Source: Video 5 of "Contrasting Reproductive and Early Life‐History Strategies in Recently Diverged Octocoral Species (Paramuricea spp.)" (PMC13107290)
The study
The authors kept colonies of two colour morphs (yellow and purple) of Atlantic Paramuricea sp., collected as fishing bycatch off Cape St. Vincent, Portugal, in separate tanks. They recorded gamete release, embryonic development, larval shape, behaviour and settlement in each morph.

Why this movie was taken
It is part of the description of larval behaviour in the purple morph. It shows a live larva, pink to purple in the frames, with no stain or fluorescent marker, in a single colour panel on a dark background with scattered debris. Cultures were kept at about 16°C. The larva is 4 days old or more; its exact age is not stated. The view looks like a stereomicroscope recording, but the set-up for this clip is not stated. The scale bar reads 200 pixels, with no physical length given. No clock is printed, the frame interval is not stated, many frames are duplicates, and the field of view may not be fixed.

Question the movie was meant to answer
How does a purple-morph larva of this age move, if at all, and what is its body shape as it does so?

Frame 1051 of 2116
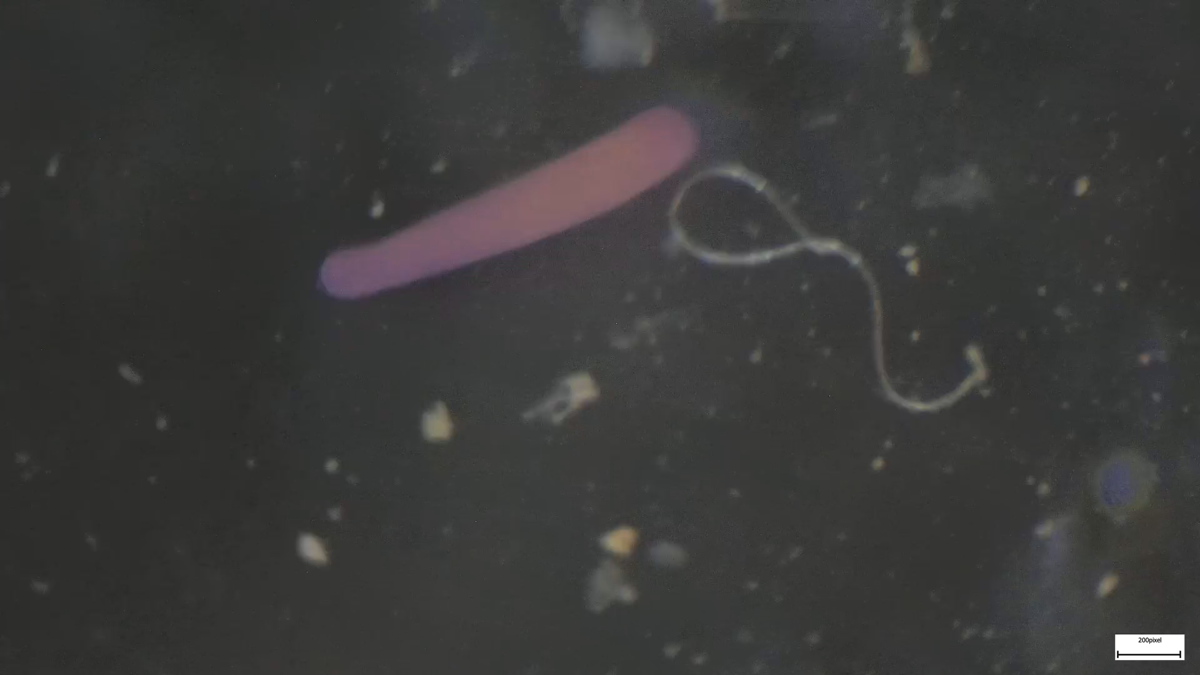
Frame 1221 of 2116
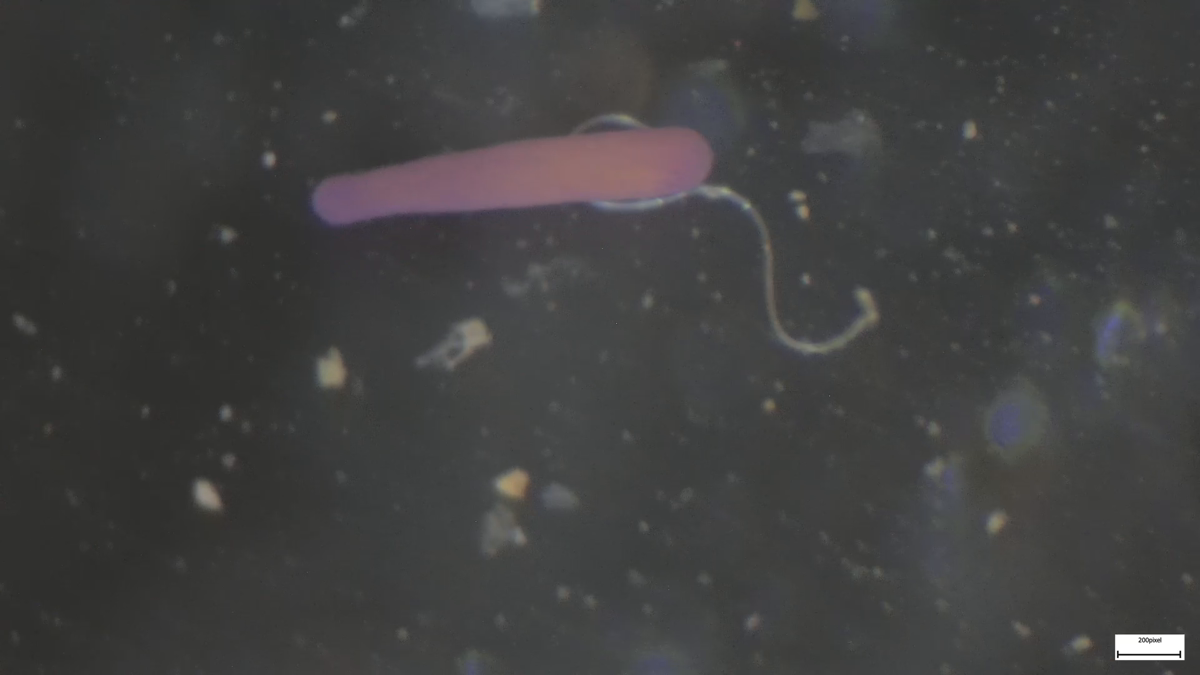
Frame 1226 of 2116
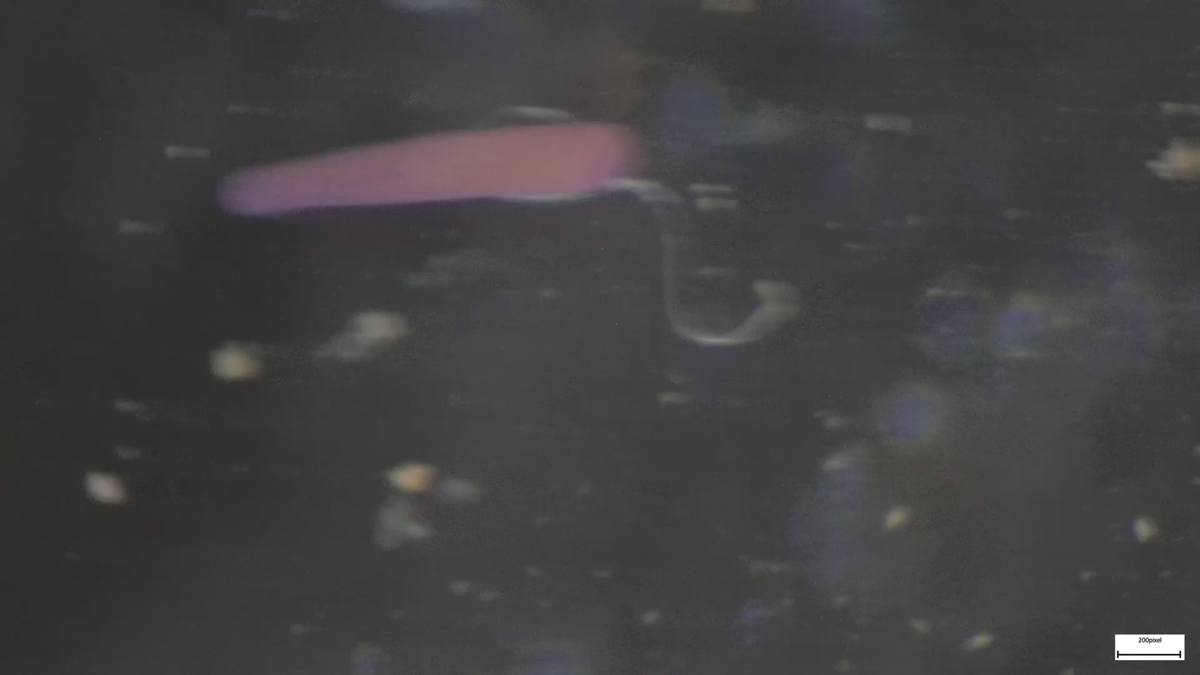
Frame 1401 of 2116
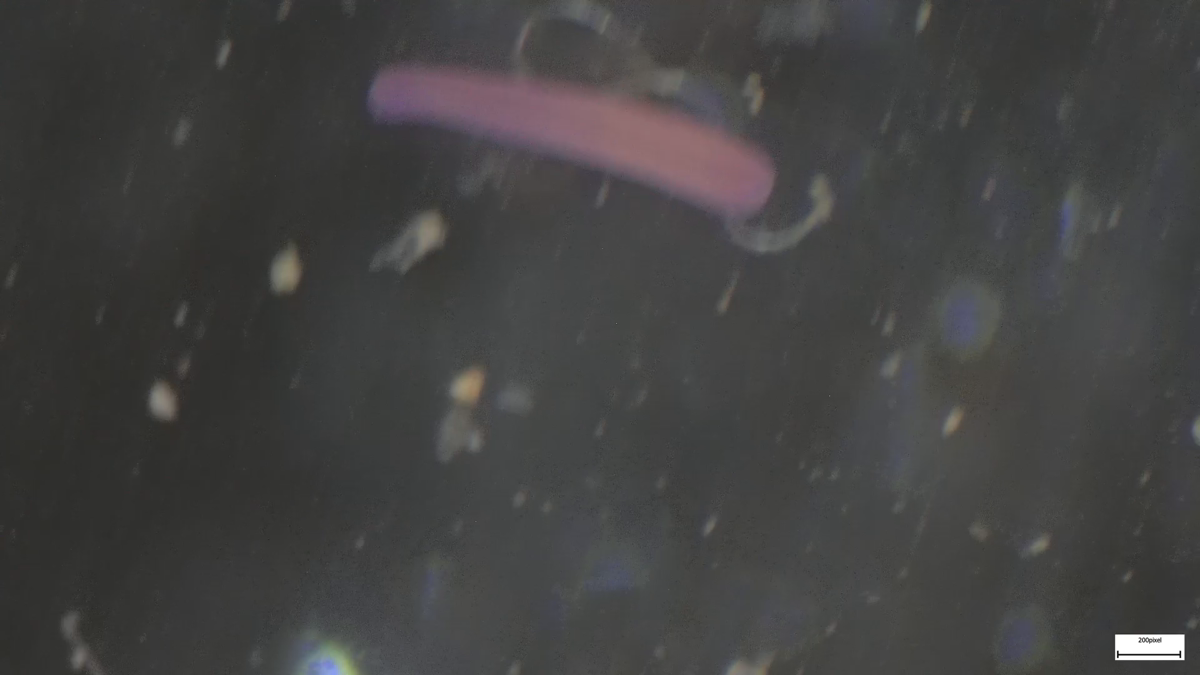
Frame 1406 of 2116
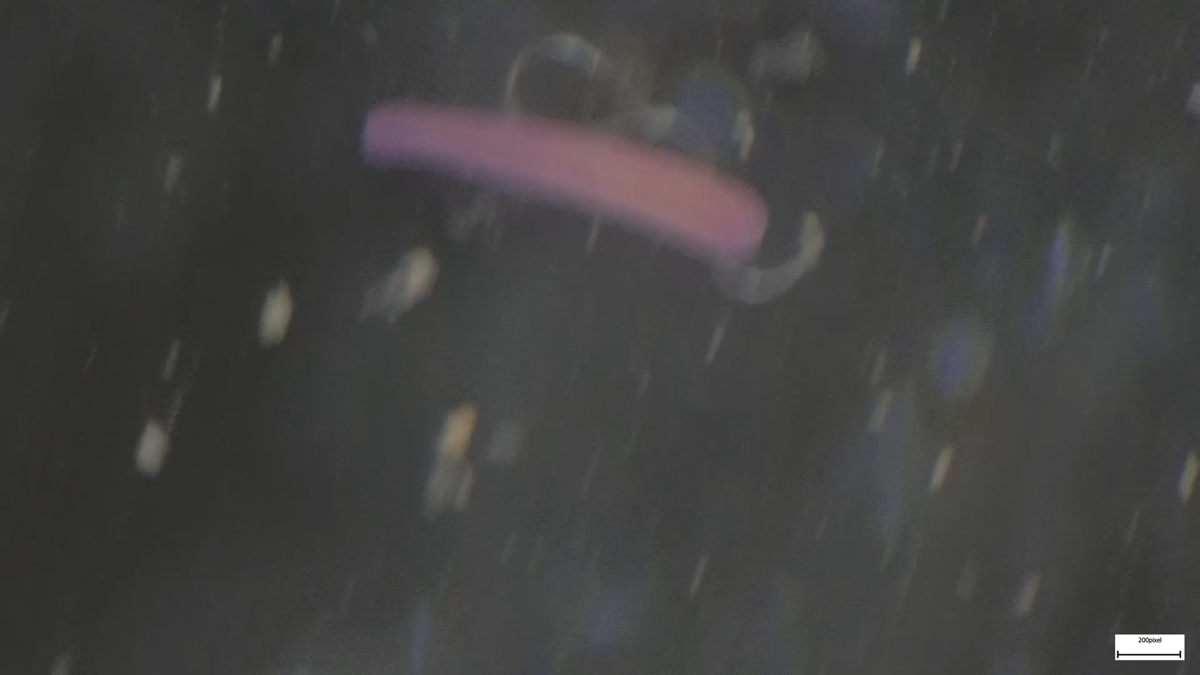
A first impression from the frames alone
The leading end follows the course of the strand, as if guided by contact. Seen in frames: the first turn ends and the opposite turn begins as the front reaches the strand's loop. Measured against the strand itself (frames 1051, 1149, 1221, 1270, 1330, 1390, 1451, 1511), the front then moves along the loop, over the crossing point, down the descending limb and into the hook. By eye it stays within about a tenth of a body length of the strand. Its path is steepest where the strand descends and flattens near the hook, although the body axis points less steeply; this is the sideways sweep of the front noted earlier. Inference: the front may sense the strand and steer along it, or the strand may mechanically deflect the soft front. Coincidence with a spontaneous turn is also possible, because it is one pass and strand depth is unknown. Contact guidance along fibres or edges could matter to a bottom-crawling larva searching for a place to settle.

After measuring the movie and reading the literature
Crawling coral larva's turn coincides with a strand
In one pass by one crawling coral larva, the front end swept along the outside of a looped thread for about three-quarters of a body length, but its turn had begun just before it overlapped the thread and it then cut across the hook at the end, so the clip does not show that the thread steered it.

One purple-morph planula crawls broad end first across a debris-strewn floor and meets a thin looped strand, once. Repeat passes and a side view, which any claim of steering needs, do not exist here, so cause is untested. I fixed the debris in place by registration and tracked the body against it.

One of the two stretches measured fits the first reader's account. From frame 1041 to 1345 the tip runs outside the loop and down the descending limb, on average 0.06 body length away and 13 degrees from the strand's direction. The front swings sideways, moving about 49 degrees downward while the body points nearly level. The other stretch fails. From 1345 to 1569 the front crosses the hook at about 60 degrees and leaves almost straight. It stays close only because the hook is small.

Did the strand cause the turn? Its onset suggests not. The leftward bend had dropped from 35 to 13 degrees before overlap, and heading peaked at 961-1009, at least 32 px away, although it had fallen by only about 2 degrees at 1041. The same larva reversed its bend at the start of the clip, far from the strand, and then turned as tightly per distance crawled (0.0042-0.0048 against 0.0044 rad/px). One arc fitted to the tip path lies as close to the strand as the path itself (24.5 against 24.7 px), which meets the first reader's own condition for refutation.

Several measurements go the other way. The early turn was made while crawling slowly; against the turning at frames 385-961 the strand turn is 2-2.6 times tighter. Turning per frame doubles while the front crosses the loop and limb, and crawling slows by about a third. Arcs drawn from the starting pose (0-5%), rotated or mirrored strands (2.5-14%) and replayed strand-free paths (1.6%) seldom match as well, although these tests were chosen after the fact. Dish movement does not track the turn rate, but front displacement does correlate with it.

Friction or a small step under a soft front could tighten a turn without sensing. The body passes over the loop and limb but under the hook, and the strand is not visibly displaced, so contact cannot be read from above.

My reading, an inference, is a weave that coincided with the strand (55%); mechanical tightening 30%, tactile guidance 10%, dish or water movement 5%. Two other movies opened give no equivalent encounter. The paper's passages say only that larvae crawl slowly; Figs 8, 10 and 13 show no paths. The nearest paper opened reports bottom crawling in P. clavata; others opened concern settlement on texture.

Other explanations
1. Mechanical effect of the strand (friction, or a step under the soft front) tightened the turn: about 30%. For: body overlaps the strand, slower crawling, doubled turn rate, tighter than turns at 385-961. Against: strand not visibly displaced; speed did not recover once the front had left, though the body was still crossing. Contact untested.
2. Sensory contact guidance: about 10%. For: 13 deg mean alignment along loop and limb; low chance matches. Against: heading peak before overlap, hook not followed, one pass. Sensing a few tens of px away cannot be excluded.
3. Dish or water movement: about 5%. The view is shifted repeatedly at 1041-1420. Against: turn rate does not correlate with stage speed (rho = -0.08, p = 0.34) and turning is at least as fast in quiet intervals (0.19 against 0.15 deg/frame, 64 and 248 frames). For: front displacement correlates with stage displacement (dx rho = -0.43, p = 1.5e-7; dy rho = -0.21, p = 0.014), which may be registration error or real slip.
4. Illusion from the moving field or zoom: excluded by debris registration.

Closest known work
NEAREST: PMC7581755 (opened, passages): Paramuricea clavata larvae spend 95% of time on the bottom and otherwise crawl or fall freely. Same: benthic crawling in a sister species. Left as new: only a path measured against debris and a strand, in one larva.
PMC4324781 (opened, passages): coral and sponge larvae explore surfaces, touch them repeatedly and linger in holes before settling. Same: physical structure matters to planulae. Differs: settlement counts, no path along a fibre.
PMC12923894 (opened, passages): conditioned protrusions, with and without pores, direct coral settlement. Differs: settlement endpoint, no steering.
PMC12225738 (abstract opening only): aboral cell types of planulae and settlement; bears on sensing only.
No paper on planulae following a strand appeared in 7 searches of titles and abstracts.

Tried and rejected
First feature matching produced no output and was rewritten. Registration failed at frames 1053, 1057 and 1405. A band-fitting script for video 4 failed; only orientation was tracked there, where apparent body length and wide-end sign are unstable, so its five reversals are indicative only. Replayed strand-free path pieces overlap and are not independent. Strand-free cap-path curvature extremes (up to 0.008/px) include zoom and blur noise, so turning per distance was used, which is itself inflated when crawling is slow. Frame interval is unknown; rates are per file frame. The strand was traced by hand from frame 1049.

